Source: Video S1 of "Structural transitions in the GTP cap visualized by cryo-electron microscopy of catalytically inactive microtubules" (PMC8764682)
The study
The authors use cryo-electron microscopy and TIRF microscopy of microtubules assembled from purified recombinant human tubulin, carrying mutations at the catalytic glutamate of alpha-tubulin (E254) meant to block GTP hydrolysis, to study the GTP-bound microtubule lattice and how end-binding (EB) proteins bind it.

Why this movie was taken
It is an example full field of view from the TIRF assays with the E254N mutant. There are no cells. Unlabelled, hence invisible, E254N tubulin (12.5 µM, with GTP) polymerises from surface-attached, GMPCPP-stabilised porcine brain microtubule seeds labelled with CF640R (magenta). mGFP-EB3 (20 nM, green) reports where EB3 is bound; its brightness reflects how much is bound. Single panel, 30 °C. Imaging began 2 to 3 min after the chamber was sealed. The stamp is min:sec and runs from 00:00 to 20:00; 61 frames, so about 20 s apart. Scale bar 10 µm.

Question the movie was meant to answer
How do E254N microtubules grow from the seeds over time, and how is EB3 distributed along them and between them?

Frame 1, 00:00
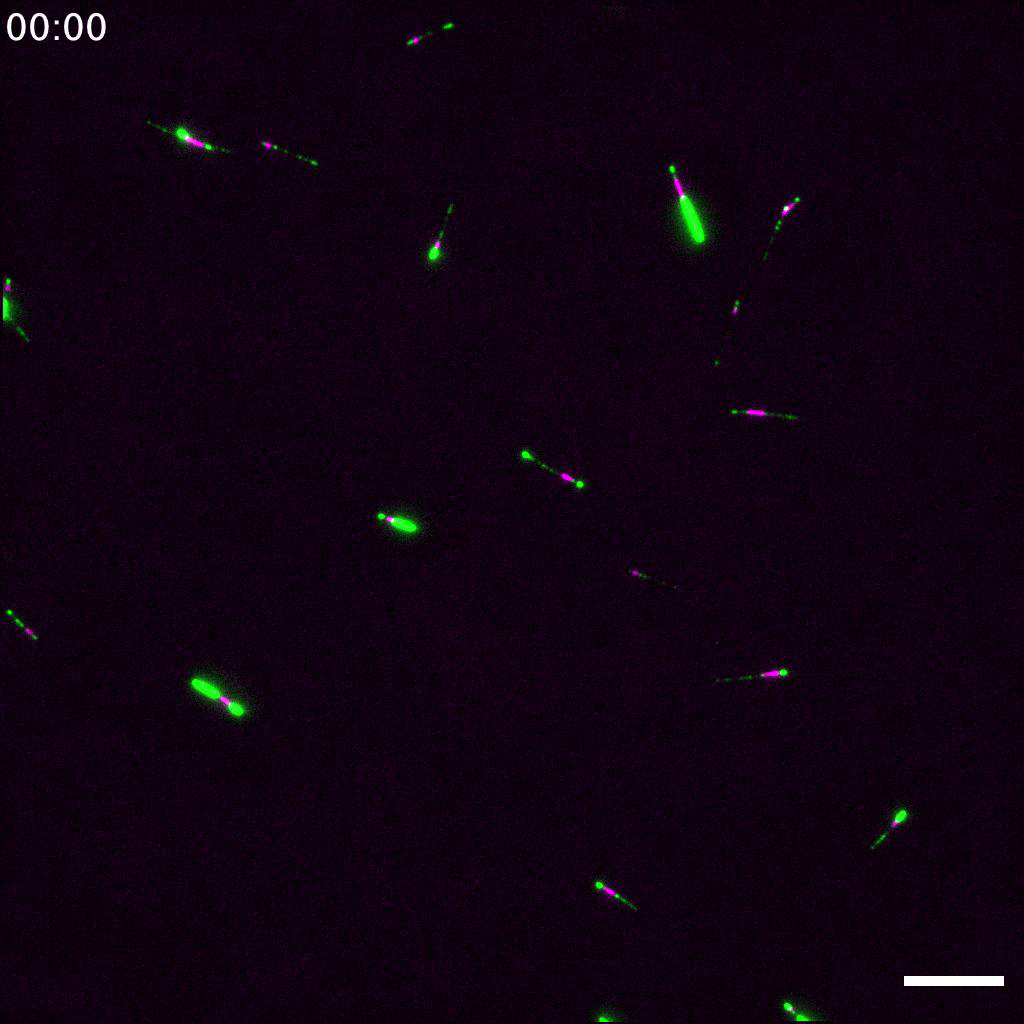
Each microtubule here is a GMPCPP seed, fixed to the glass, that templates new polymer at both ends from unlabelled E254N tubulin. Normally, E254 on the alpha-tubulin of an arriving dimer completes the site that hydrolyses GTP on the beta-tubulin it docks onto (PMC13629189), so EB proteins, which bind between protofilaments and sense the nucleotide-dependent lattice state, form a comet at the growing end. If the mutation blocks hydrolysis, the whole extension should stay GTP-bound. The experiment asks whether EB3 then sees one uniform lattice.

Growth is already under way, since assembly began 2 to 3 minutes earlier: most seeds carry EB3-marked extensions, often up to about 5 µm long and commonly longer on one side. The longer side is probably the plus end, but nothing here marks polarity. EB3 largely avoids the seeds, and its binding to the new polymer is strikingly uneven. Some extensions are saturated with it along several micrometres, while others carry only faint speckles, with denser spots at some tips or beside seeds. One seed can bear a dense extension on one side and a sparse one on the other, so differences in EB3 supply cannot easily explain this. The mutant lattice may adopt more than one EB3-binding state, perhaps by differing conformation; bundling could also brighten segments, and their apparent thickness is partly glare. Sparse extensions may reach further than EB3 reveals.

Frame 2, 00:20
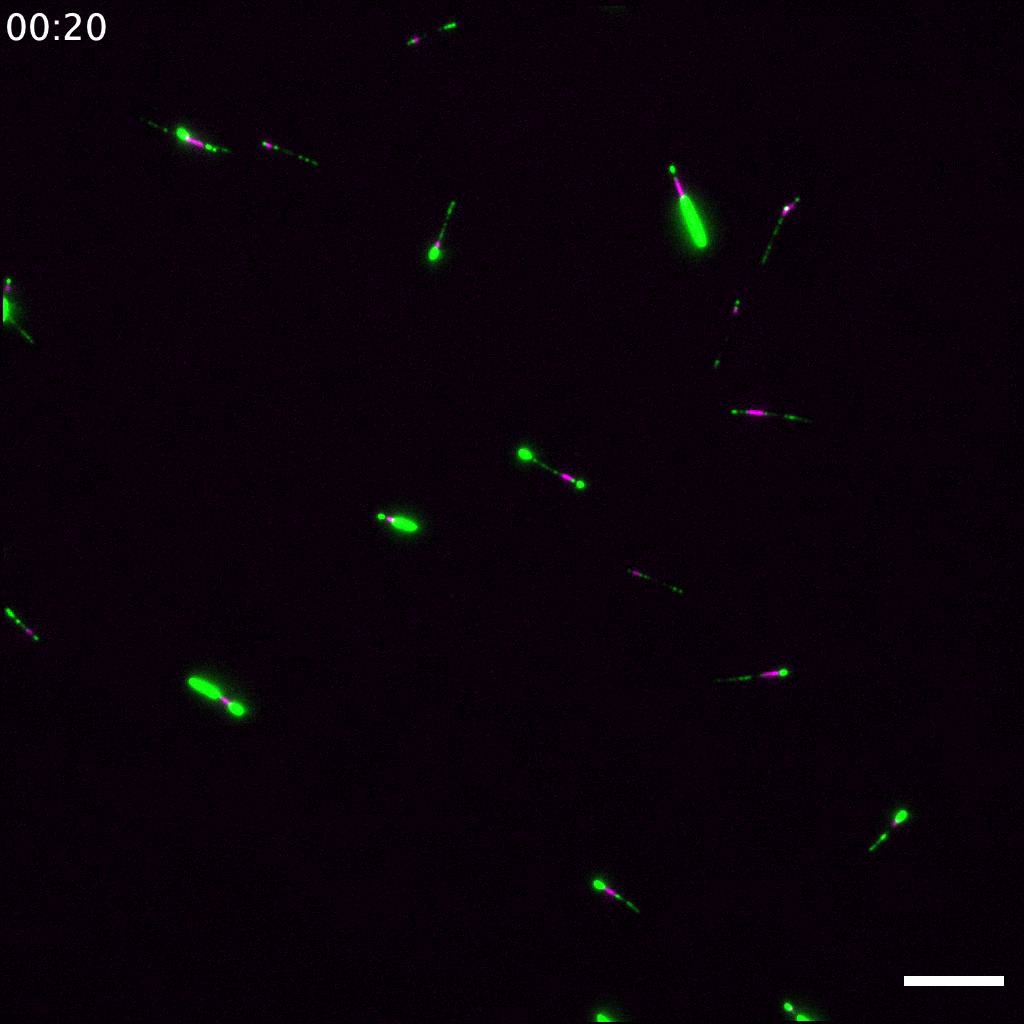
E254N tubulin keeps adding to extension ends while existing EB3-rich lattice holds its state. Several ends advance about 0.5 µm in 20 s, on both densely and sparsely decorated extensions. Some sparse ends seem to advance further, but EB3 speckles locate them poorly. The short dense extension near the centre barely lengthens, and I see no clear shortening.

The most informative microtubule is the central one with a dense EB3 patch at its far end: the patch enlarges outward, while the stretch between it and the seed stays sparse. New subunits probably adopt the state of the lattice already at the tip, though more EB3 binding within the patch could contribute. Long dense segments also stay bright behind their tips, whereas on wild-type microtubules EB signal typically decays within seconds to tens of seconds. That fits blocked hydrolysis, but does not explain the sparse lattice. The speckles there shift between frames, consistent with EB3 exchange at scattered sites.

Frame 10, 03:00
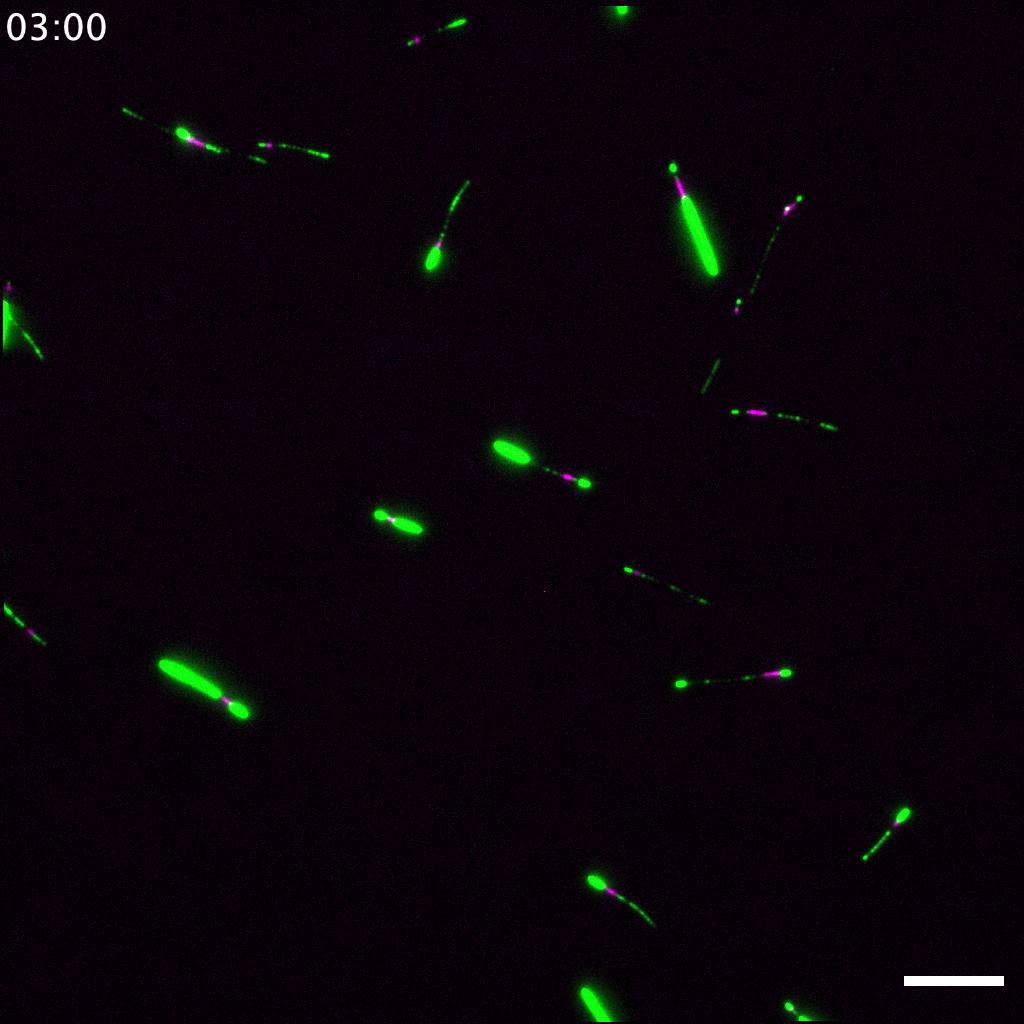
E254N tubulin keeps extending the lattice with no clear shortening, and EB3 density does not track growth speed. Longer extensions of both kinds typically add about 2 to 4 µm in 160 s, near 1 µm per minute. Many opposite ends barely advance, consistent with slower minus ends, yet several carry dense EB3, so fast assembly is not needed for the EB3-rich state.

The central patch lengthens outward by over 2 µm while its inner border stays put and the older lattice toward the seed remains sparse. This strengthens the idea that new subunits copy the state at the tip, since a transformation spreading through existing lattice should move inward too.

The main event is that most sparse extensions start to lay down lattice that binds more EB3. One at right becomes saturated at its tip between 02:20 and 03:00, after about 3.5 µm of further growth; at least six others, including those at upper left and lower right, add lattice that is denser but not saturated, while the part nearer the seed stays sparse. A change in tip structure, perhaps in protofilament conformation, fits each case. So many switches within about three minutes suggest a shared trigger too, perhaps conditions settling after the chamber was sealed.

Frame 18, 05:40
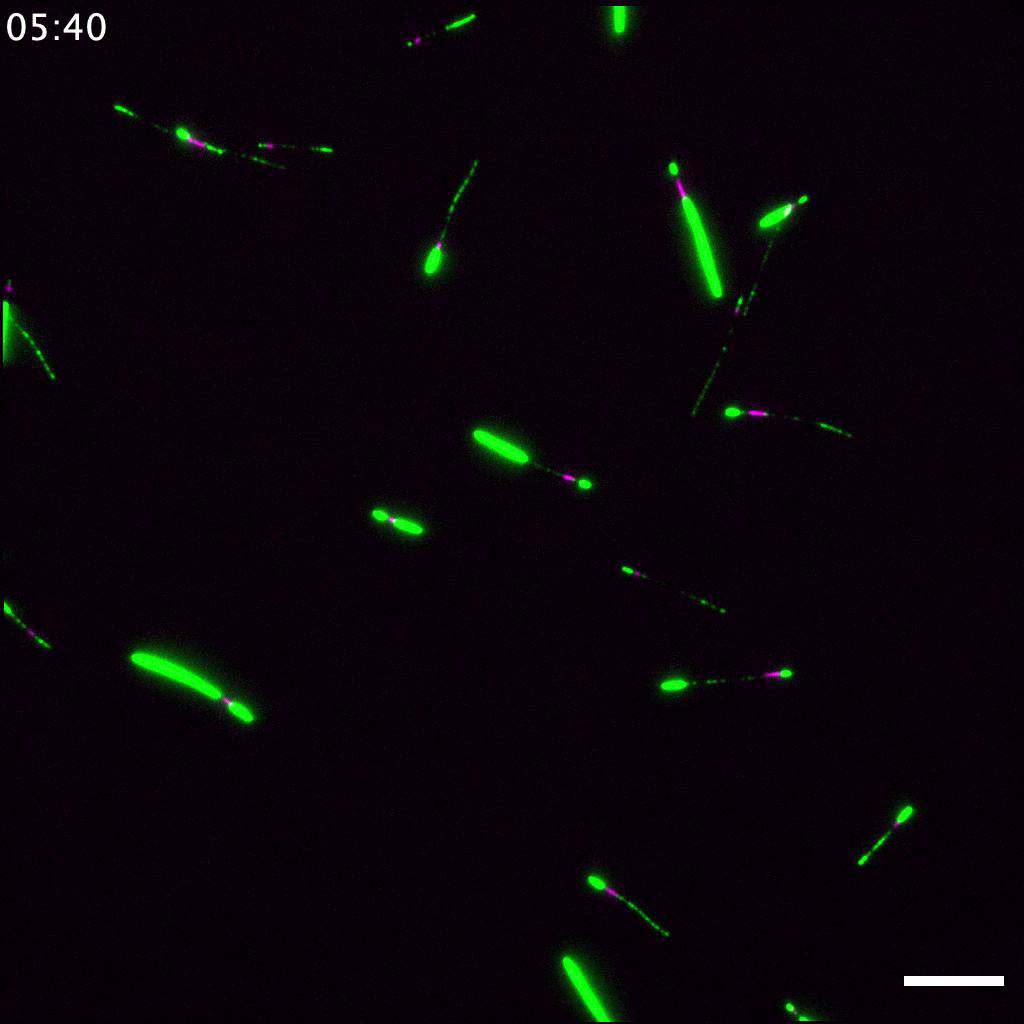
Dense EB3 lattice newly begins at a seed in this interval. At the upper right, a seed that showed only a bright EB3 spot at 03:00 sends out a short dense extension between about 04:00 and 04:20, and it reaches about 3 µm by 05:40. It diverges from a sparse extension that leaves the same seed region and itself gains about 2 µm or more. Two lattices started so close together share soluble tubulin and EB3, so the difference probably lies in the structure set when each nucleated. A second, overlapping seed may account for the branching. Just below, the short end of another seed, opposite a long speckled extension, also lengthens by about 1 µm as dense lattice.

The patch that switched on at the right now lengthens outward by over 1 µm while its inner border holds, repeating what the central patch still does. Borders left by the earlier partial switches on other extensions also stay where they formed. Both patterns further support templating at the tip. Dense and sparse tips commonly advance about 2 µm in 160 s, but the short dense microtubule near the centre has essentially stalled and keeps its EB3, so the state survives several minutes without new growth.

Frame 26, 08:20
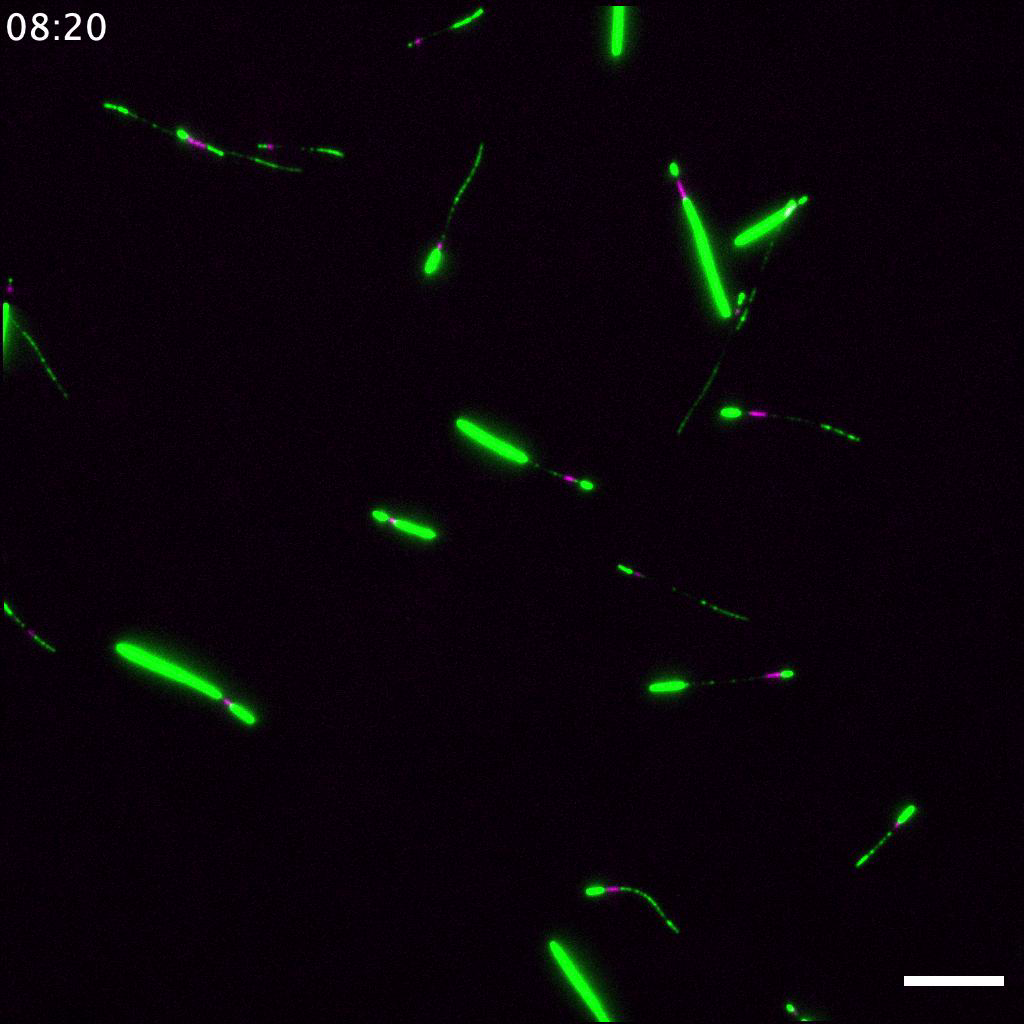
E254N lattice keeps growing, and a microtubule bends sharply without becoming EB3-rich throughout. Near the bottom, between 07:00 and 07:20, a seed swings round and its sparse extension curves into an arc, which relaxes somewhat by 08:20. The seed probably lost part of its attachment while the far lattice stayed held, though flow or a push from the growing tip could also contribute. EB3 remains speckled around the curve, so bending alone does not appear to trigger the dense state. Its tip had already gained a short, denser EB3 segment by 07:00, just before the swing, so that change was probably made during growth.

The dense lattice that began at the upper-right seed extends by about 3 µm, slightly faster than established dense and sparse extensions, many of which add about 2 µm. The central and right-hand patches lengthen outward by about 2 and 1 µm with no inward spread, strengthening templating at the tip. The short dense microtubule near the centre was paused rather than permanently stalled: it resumes just before 07:00 and gains about 1.4 µm, so the EB3-rich end remained competent to add tubulin.

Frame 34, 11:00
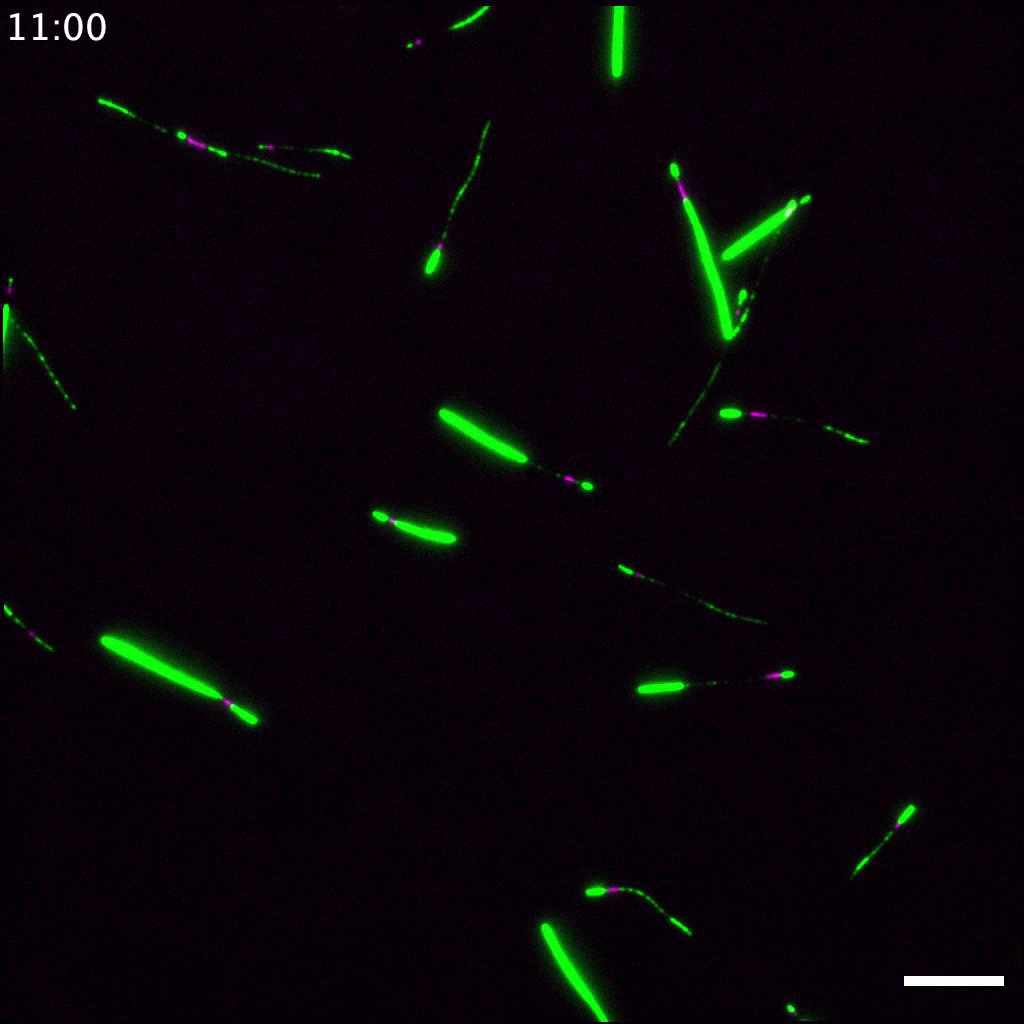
E254N tubulin keeps extending both lattice types at similar rates, and neither state visibly spreads into older lattice. Longer dense and sparse extensions mostly add 1 to 2.5 µm in 160 s, while many dense opposite ends hardly move. The short dense microtubule near the centre gains about 2 µm after its pause, whereas the lattice that began late at the upper-right seed slows to roughly 2 µm. Pace therefore varies over time within the EB3-rich state.

Tip state can also switch back. At lower right, the tip leaves a dense segment and from about 09:00 to 10:00 adds thinner, sparsely marked lattice, while the dense segment behind it persists. Copying at the tip is therefore not perfect, and the change to dense is not one-way.

Around 10:40 to 11:00, a long dense tip reaches a sparse microtubule crossing its path. The sparse lattice beyond the crossing stays speckled, so there is no early sign that contact transfers the dense state, although they may only overlap in projection.

The bent microtubule near the bottom straightens partly as its thickened tip segment lengthens, still below the saturated patches. Intermediate binding like this may mean only some protofilaments, or short stretches, offer good EB3 sites.

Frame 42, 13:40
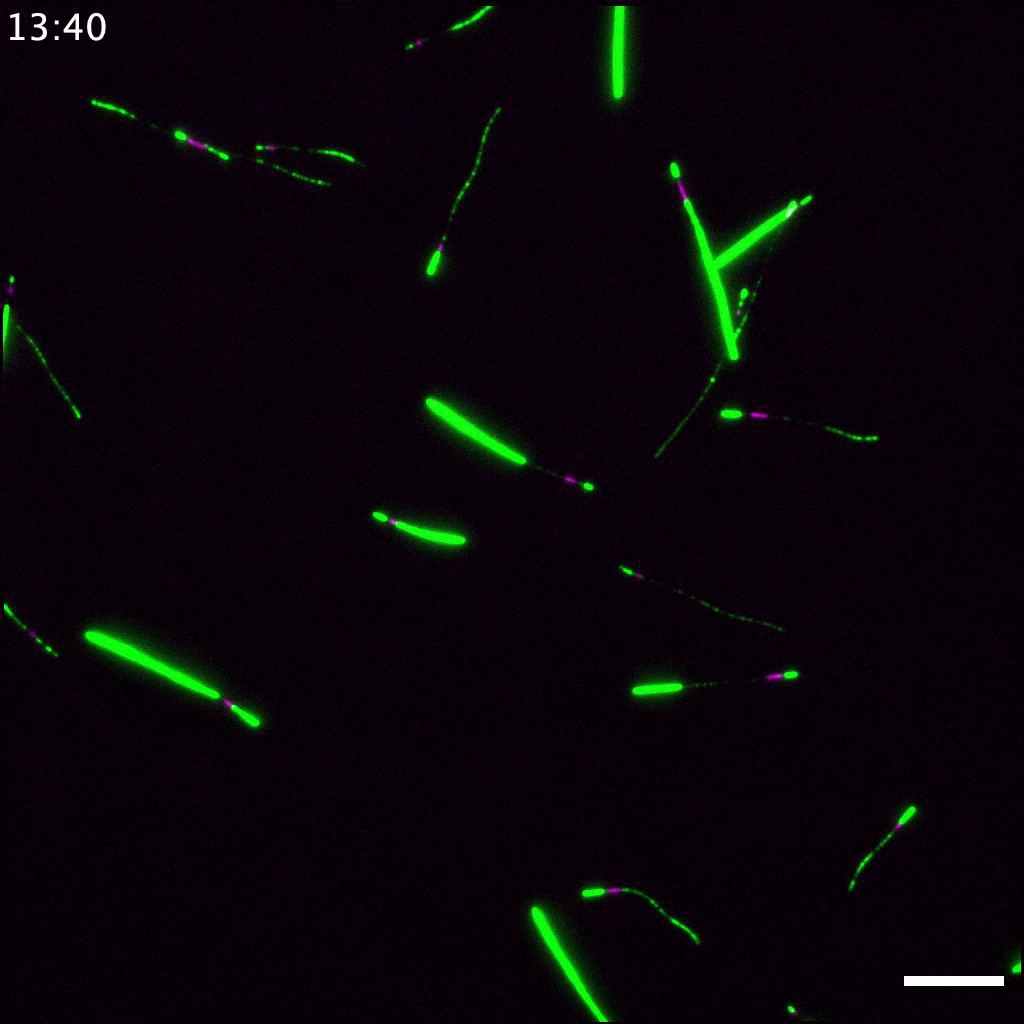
E254N tubulin is still being added without visible shortening, and most ends keep their earlier pace. Long dense ends again gain about 1.8 to 2.2 µm in 160 s, and sparse ends 0.7 to 2 µm. Only particular tips slow: the right-hand patch and the short dense microtubule near the centre gain about 0.7 µm each, the latter pausing again. Such selective slowing points to individual tip structure rather than to a general fall in free tubulin. The central and right-hand patches still show no inward spread.

Tips keep switching both ways. The lower-right tip, after a short sparse stretch, adds denser lattice again, while an upper-left tip that had been making dense lattice starts to add sparse lattice.

The long dense tip grows about 2 µm past the sparse microtubule it met, which stays speckled on both sides. One bright EB3 spot appears on that older sparse lattice at 11:20 and persists, but over 3 µm from the dense tip, so contact is an unlikely cause; a lattice defect or a captured cluster is possible. The late-starting dense lattice reaches the other dense microtubule's flank near the end.

Older dense lattice now looks slimmer than lattice near the tips. EB3 shared over more polymer should dim both, so age probably matters too, or bleaching if EB3 exchanges slowly.

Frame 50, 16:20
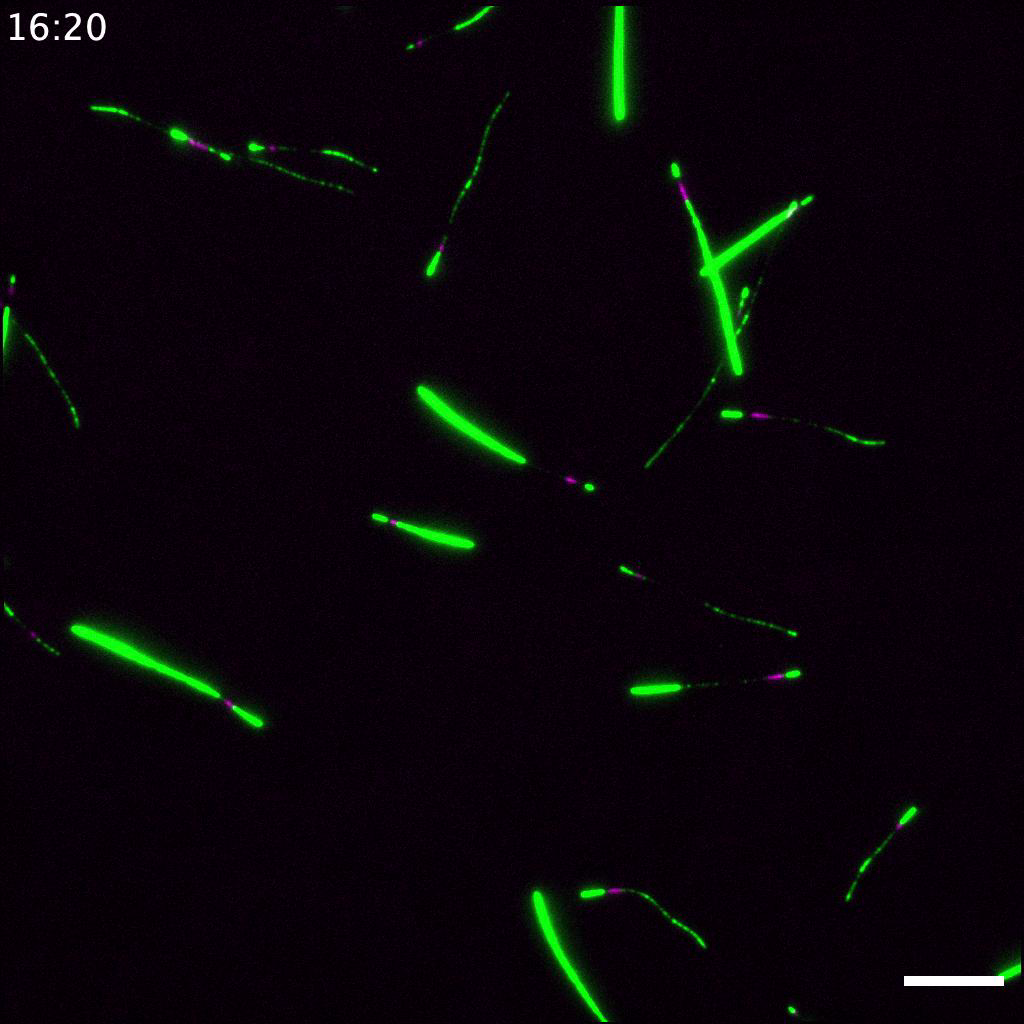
E254N tubulin still adds to both lattice types with no clear shortening, mostly 1 to 2 µm in 160 s. The right-hand patch nearly stalls at about 0.2 µm, while the central patch adds about 1.3 µm.

Dense lattice keeps arising late. The long sparse microtubule below the centre starts a dense segment at its tip at about 14:00 to 14:20, after more than 10 minutes of sparser growth, and at upper left a seed's short end becomes dense and lengthens. A shared early trigger therefore cannot explain every switch. Speckles between the first microtubule's seed and its denser part thin and flicker, consistent with sparse exchange on a lattice that persists.

The late-starting dense lattice was not blocked by the dense microtubule it reached: its tip emerges on the far side by about 15:20 to 16:00 and projects roughly 1 µm by 16:20. It probably slid over or under.

The crossed dense microtubule carries thinner, beaded EB3 nearest its seed, while its younger lattice stays saturated. Other long dense extensions thin in the same graded way, and the inner ends of both patches taper. EBs exchange rapidly at growing tips (PMC6398475), so if that holds here, bleaching alone fits poorly and slow ageing of the lattice is plausible.

